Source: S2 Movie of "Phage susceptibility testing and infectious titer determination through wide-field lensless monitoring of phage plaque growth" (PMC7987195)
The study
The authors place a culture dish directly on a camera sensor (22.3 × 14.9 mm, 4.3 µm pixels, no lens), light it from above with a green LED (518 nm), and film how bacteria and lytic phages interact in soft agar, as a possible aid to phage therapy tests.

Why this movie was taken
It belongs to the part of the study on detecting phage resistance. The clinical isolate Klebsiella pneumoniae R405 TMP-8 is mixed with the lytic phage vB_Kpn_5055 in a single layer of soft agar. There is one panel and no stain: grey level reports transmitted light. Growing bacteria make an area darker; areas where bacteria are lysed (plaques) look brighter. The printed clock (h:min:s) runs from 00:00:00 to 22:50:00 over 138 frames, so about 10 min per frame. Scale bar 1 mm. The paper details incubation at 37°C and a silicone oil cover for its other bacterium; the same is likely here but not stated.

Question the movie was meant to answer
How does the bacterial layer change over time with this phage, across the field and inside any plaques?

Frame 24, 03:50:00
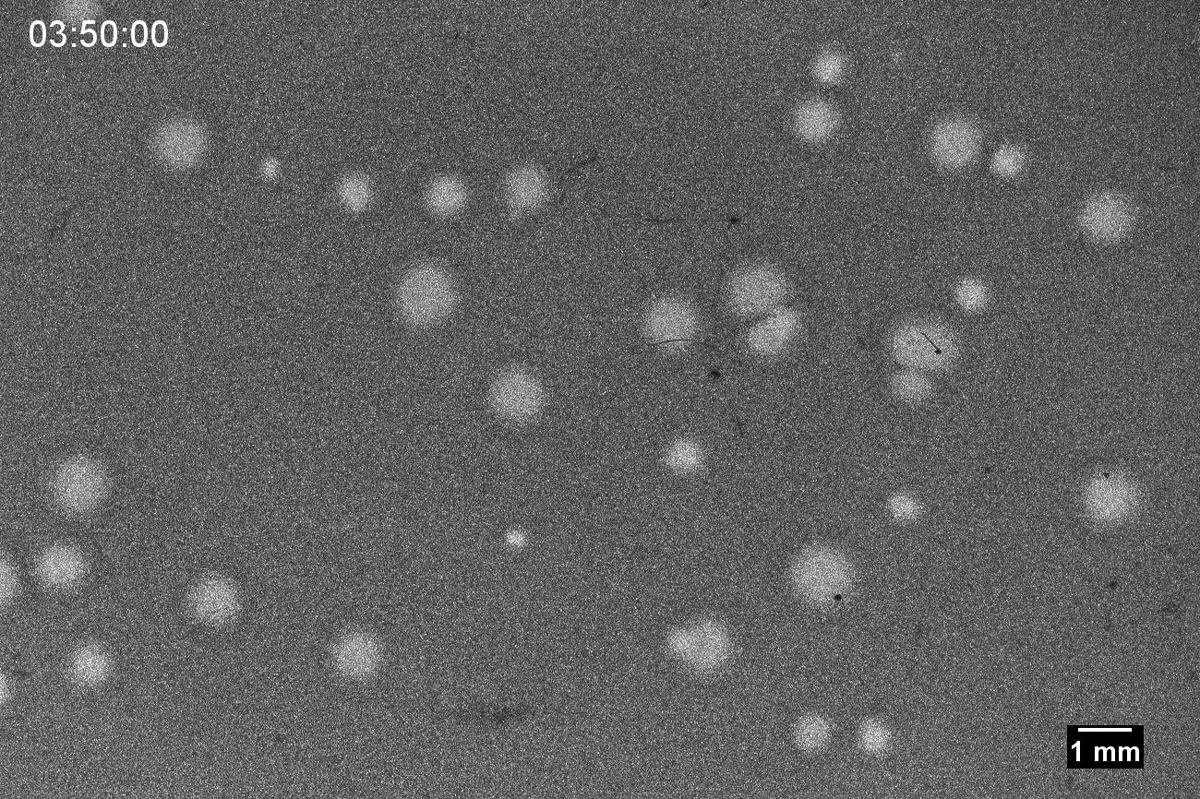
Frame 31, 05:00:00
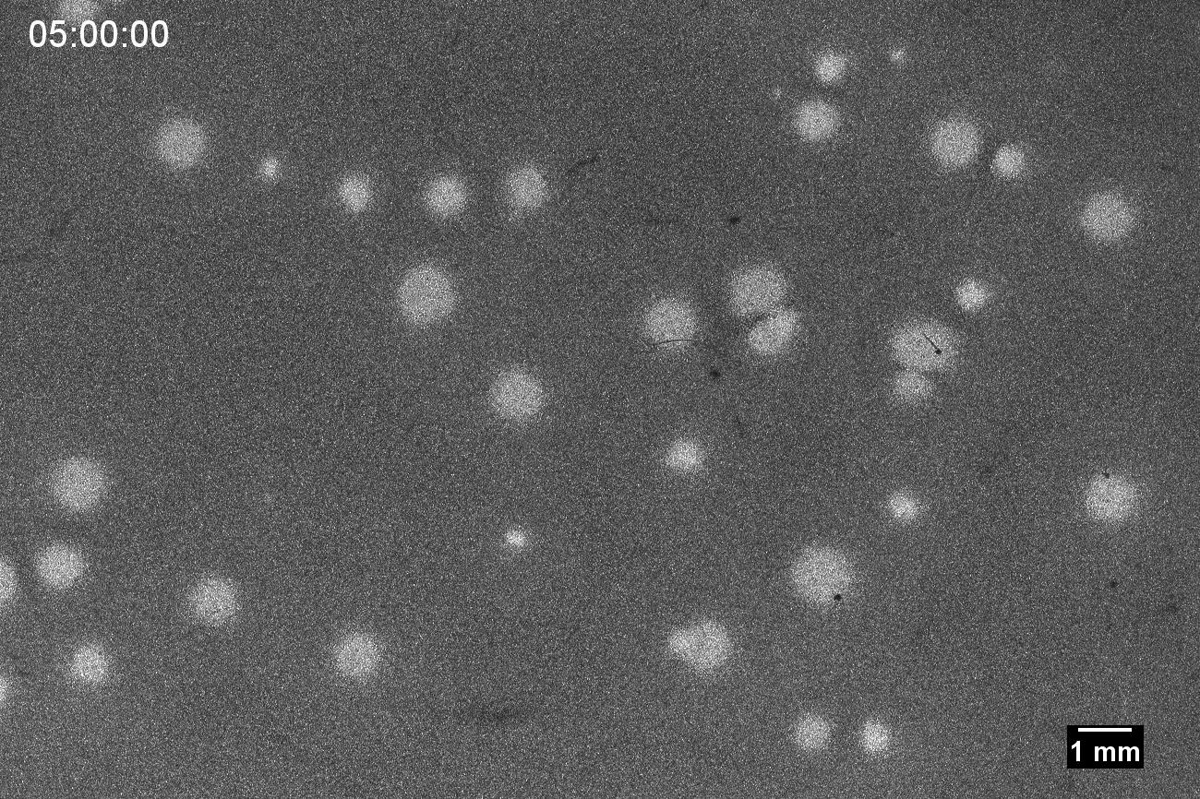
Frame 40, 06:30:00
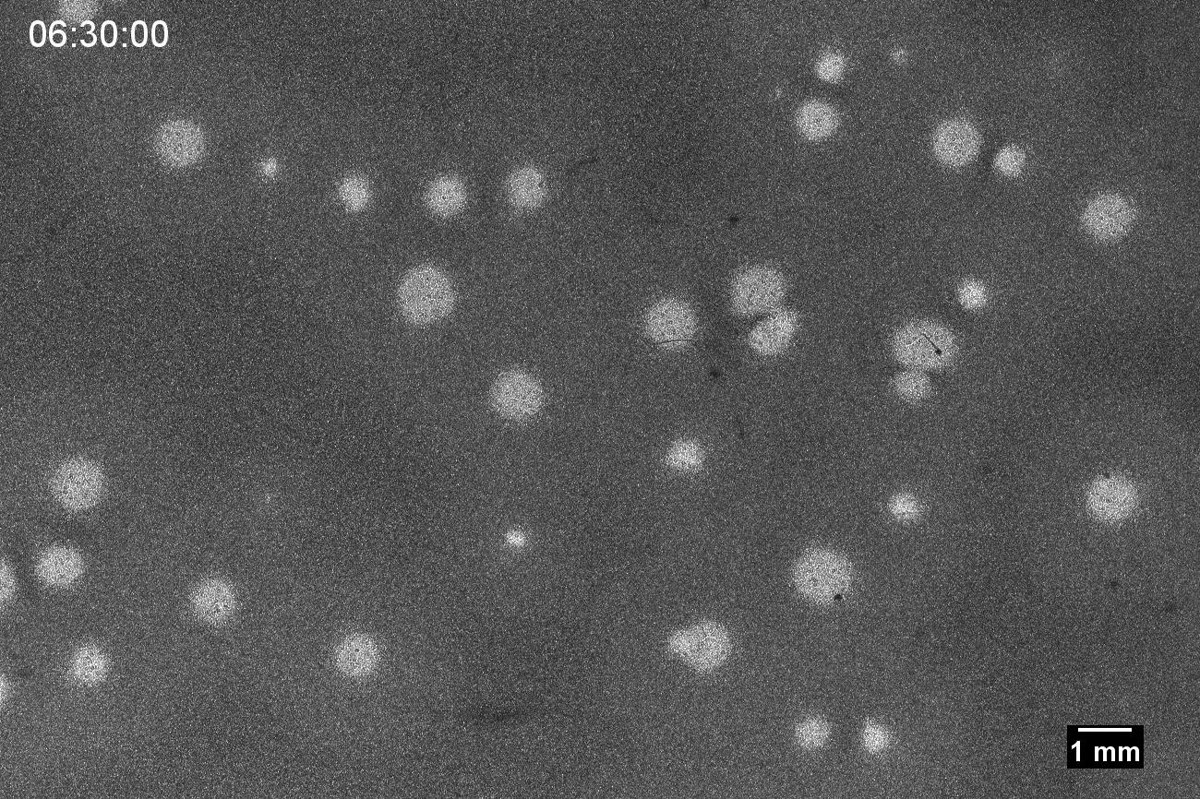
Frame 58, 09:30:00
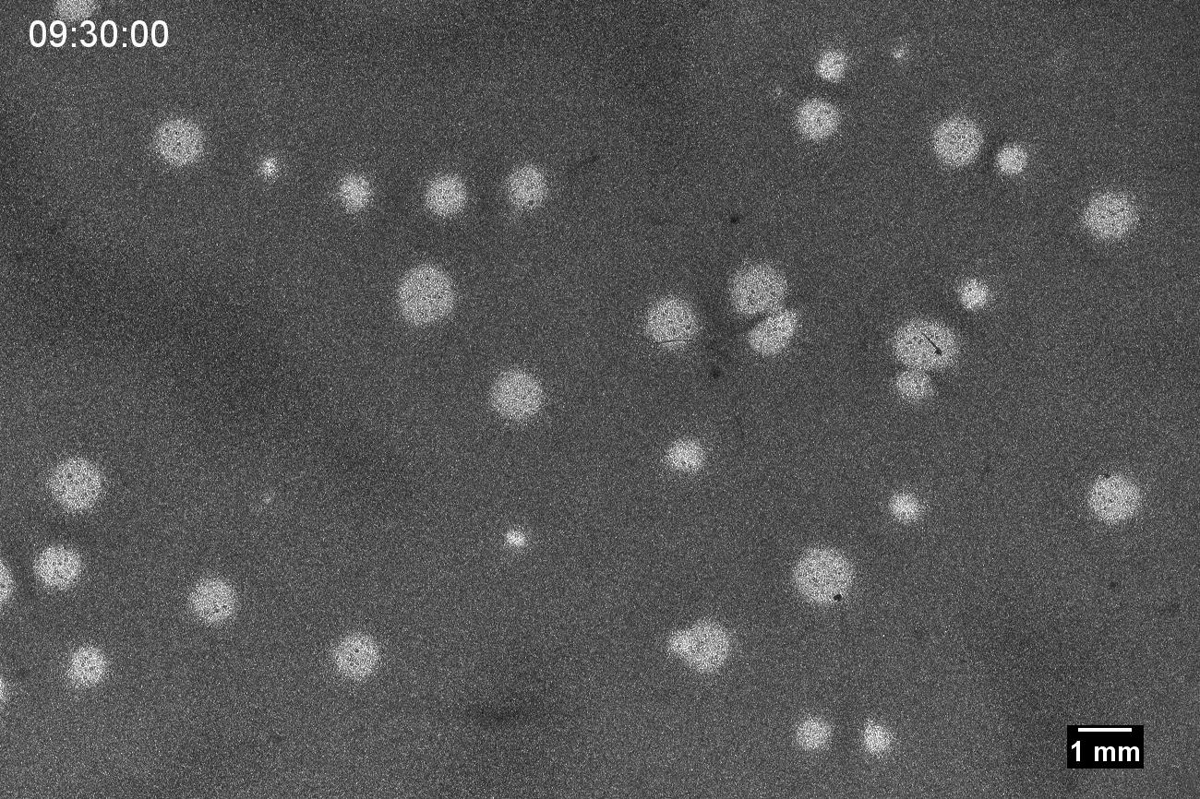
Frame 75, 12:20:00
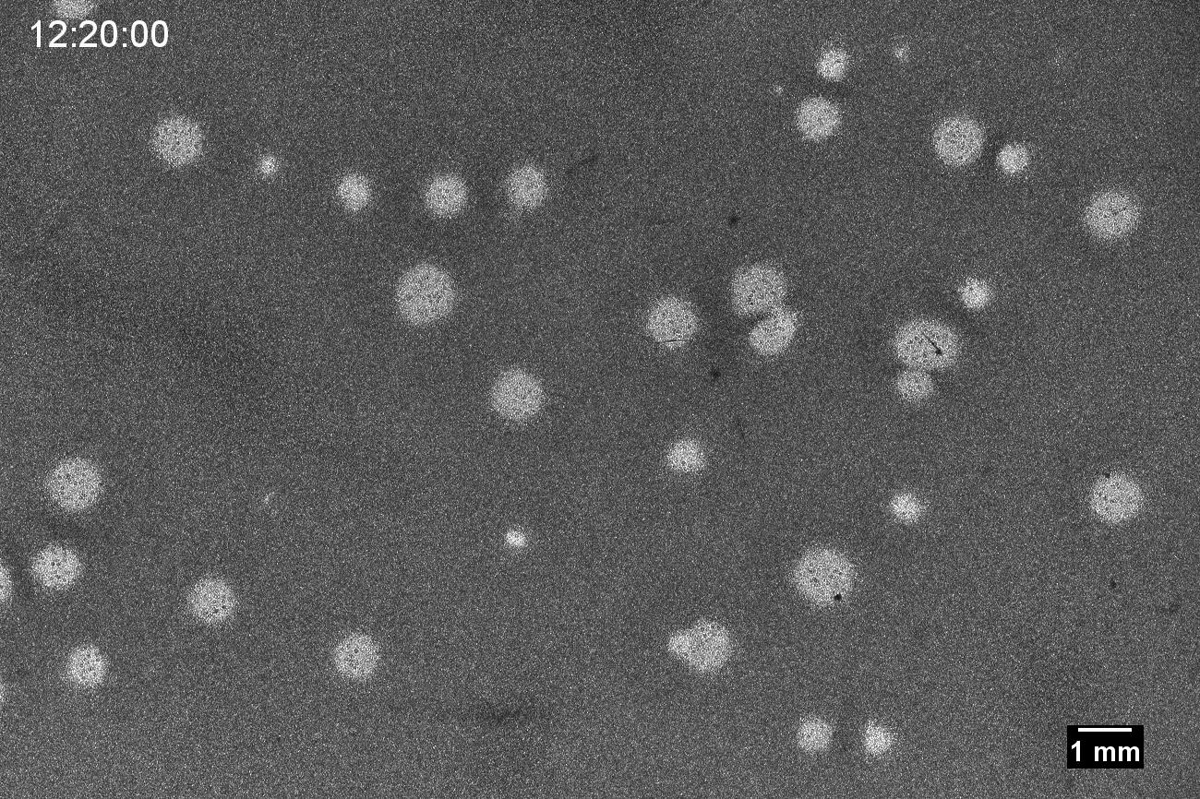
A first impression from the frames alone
Pale zones spread millimetres beyond plaques after lysis fronts have stopped. Seen: plaques arrest by about 03:50, yet the lawn around them becomes paler than distant lawn from about 04:30. The zones reach roughly 2 mm from a plaque centre by 05:00, widen, merge, and erase the last dark band by about 14:20. Plaque interiors stay level, so this is not the lamp. Inference: something released from plaques travels beyond the lysis front. Millimetres in a few hours is plausible for a freely diffusing protein but fast for a whole virion in gel, so a free capsule depolymerase is attractive. Simple nutrient release predicts denser, darker lawn near plaques, the opposite of what is seen. The fading of the remotest lawn would mark late arrival of the agent.

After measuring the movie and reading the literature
Pale halos outrun phage plaques, then vanish
After the holes made by a virus in a layer of Klebsiella bacteria almost stop growing, a pale front keeps spreading millimetres into the surrounding bacteria for several hours, until the halos merge and can no longer be seen.

What could not be tested comes first: capsule, phages and living cells were not measured across the pale zone, and there is no phage-free Klebsiella lawn or second Klebsiella movie. The halo is seen; its cause is inferred.

Lytic phages open clear plaques in a growing bacterial layer, and plaques usually stop when the bacteria stop dividing. Here that happens at about 03:50: in 11 of 11 tracked plaques the edge then moved 0.04 mm or less by 06:00. The lawn around them keeps changing. Brightness is unrelated to distance from plaques at 03:20, but by 06:00 lawn is paler near 30 of 31 plaques, and the pale zone arrives later with distance in 30 of 31; the exception is the smallest speck. Neighbouring halos overlap, so these are not 30 independent cases, and five had some trend beforehand.

The zone spreads from 1.3 mm beyond plaque edges at 04:30 to 2.2 mm at 09:30. It is true paling, not just slower growth: between 07:30 and 10:00, 1,487 of 1,591 patches lying 1.5-2.0 mm away brightened and none darkened, while lawn close to plaques stayed level. Plaque cores were steady, so the lamp is not the cause. After 10:30 the whole lawn brightens, so the final fading is only partly the front.

The S. aureus movie has no such zone, and a synthetic halo added to it was recovered. It differs in bacterium and phage, so it excludes optics better than it excludes Klebsiella physiology.

The best explanation, about 75%, is capsule loss by a phage depolymerase. The phage's closest relative is a Przondovirus, and a Przondovirus tailspike is known to make such halos. Very small plaques are weak sources, but among large plaques size makes no measurable difference. The first reader preferred a free enzyme because of speed. The data do not decide: fitted diffusion runs from virion-like to intermediate, and a linear front fits as well as a diffusive one.

A constant plaque with a growing halo that covers the dish is already described for phi15 on Pseudomonas putida, and a late halo for a Klebsiella phage. The source paper does not mention the halo; Fig 8 shows 23 h, when it is gone. This is a new case of a known kind. What is left as new is the time course in Klebsiella, and that a next-day picture misses it. Spotting purified enzyme and phage-free lysate, staining capsule across the front at 07:00, and counting phages on both sides would decide the cause.

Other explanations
1. Virions carrying the enzyme across stationary lawn without lysing it (about 35-40%, inside the 75%). For: in the closest published case phages in the halo were about tenfold fewer than in the lysis zone; some fits prefer a low D. Against: with area weighting, virion-like D (3-4 um2/s) fits worse (1.4 h) and needs thresholds of 1e-6 to 1e-9 of the mean dose. Not excluded.
2. Partial lysis of lawn by phage or released endolysin (about 12%). For: paler means less scattering. Against: paling stops at a common level without clearing; the outer membrane usually blocks outside endolysin (established knowledge). No counts of live cells.
3. Nutrient, oxygen or pH gradients (about 8%). Against: extra food predicts darker lawn near plaques; S. aureus plaques show that weakly (near-minus-far -0.014 at 12 h) and no pale zone. For: Klebsiella after 14 h also has slightly darker lawn near plaques, so such a gradient may coexist.
4. Age-dependent paling of any Klebsiella lawn. Seen after 10:30 at all distances, but cannot give the distance-ordered front before 10:00. Needs a phage-free lawn.
5. Lamp, exposure or stray light (<2%): cores steady, zone moves while plaques do not.

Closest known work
Nearest: PMC3079711 (opened), T7-like phage phi15 on Pseudomonas putida. Same: constant plaque, halo that keeps growing and eventually covers the dish, attributed to exopolysaccharide depolymerase, with virion diffusion argued. Differs: host, 1e8 pfu spots on a surface lawn at 30 C, up to 3 mm of diameter per 24 h. Left as new: Klebsiella, single plaques, 10-minute time course, about 0.33 mm/h in radius, true paling of dark lawn, and loss of visible contrast by 14 h.
PMC9044933 (opened): Klebsiella podovirus P13, no obvious halo overnight, 7-10 mm at 48 h; two time points, no front.
PMC12737672 (opened): Przondovirus Adeo, plaque halo and purified tailspike halo on K39; enzyme pretreatment blocks plaques; endpoint only.
PMC9960094 (opened): Klebsiella phage Klyazma, translucent halos and active enzyme; endpoint only.
PMC12692476 (opened): plaques affect lawn beyond their edge by virion or endolysin diffusion; other hosts and mechanism.
PMC5496888, PMC7693772 (not opened; abstracts): T7-like or Przondovirus Klebsiella depolymerases.

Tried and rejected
Lamp drift: rejected by steady cores. Chance alignment: rejected by shifted-map null. Plaque-edge spread: radii nearly fixed. General lensless optics: no zone in S. aureus, with an injected halo recovered. Only slower darkening: rejected, 1,487 of 1,591 cells truly brighten.
Came out against my reading or undecided: square-root law not favoured over linear; D depends on weighting and reaches the search limit of 4 um2/s; no size effect among large plaques; plain distance predicts arrival as well as the model; 1 of 31 plaques has no halo and 5 had a prior trend; global brightening after 10:30; reversed order after 14 h. Texture was slightly lower in pale lawn but gel drift makes it unsafe. A check returned nothing and was rerun as a check.

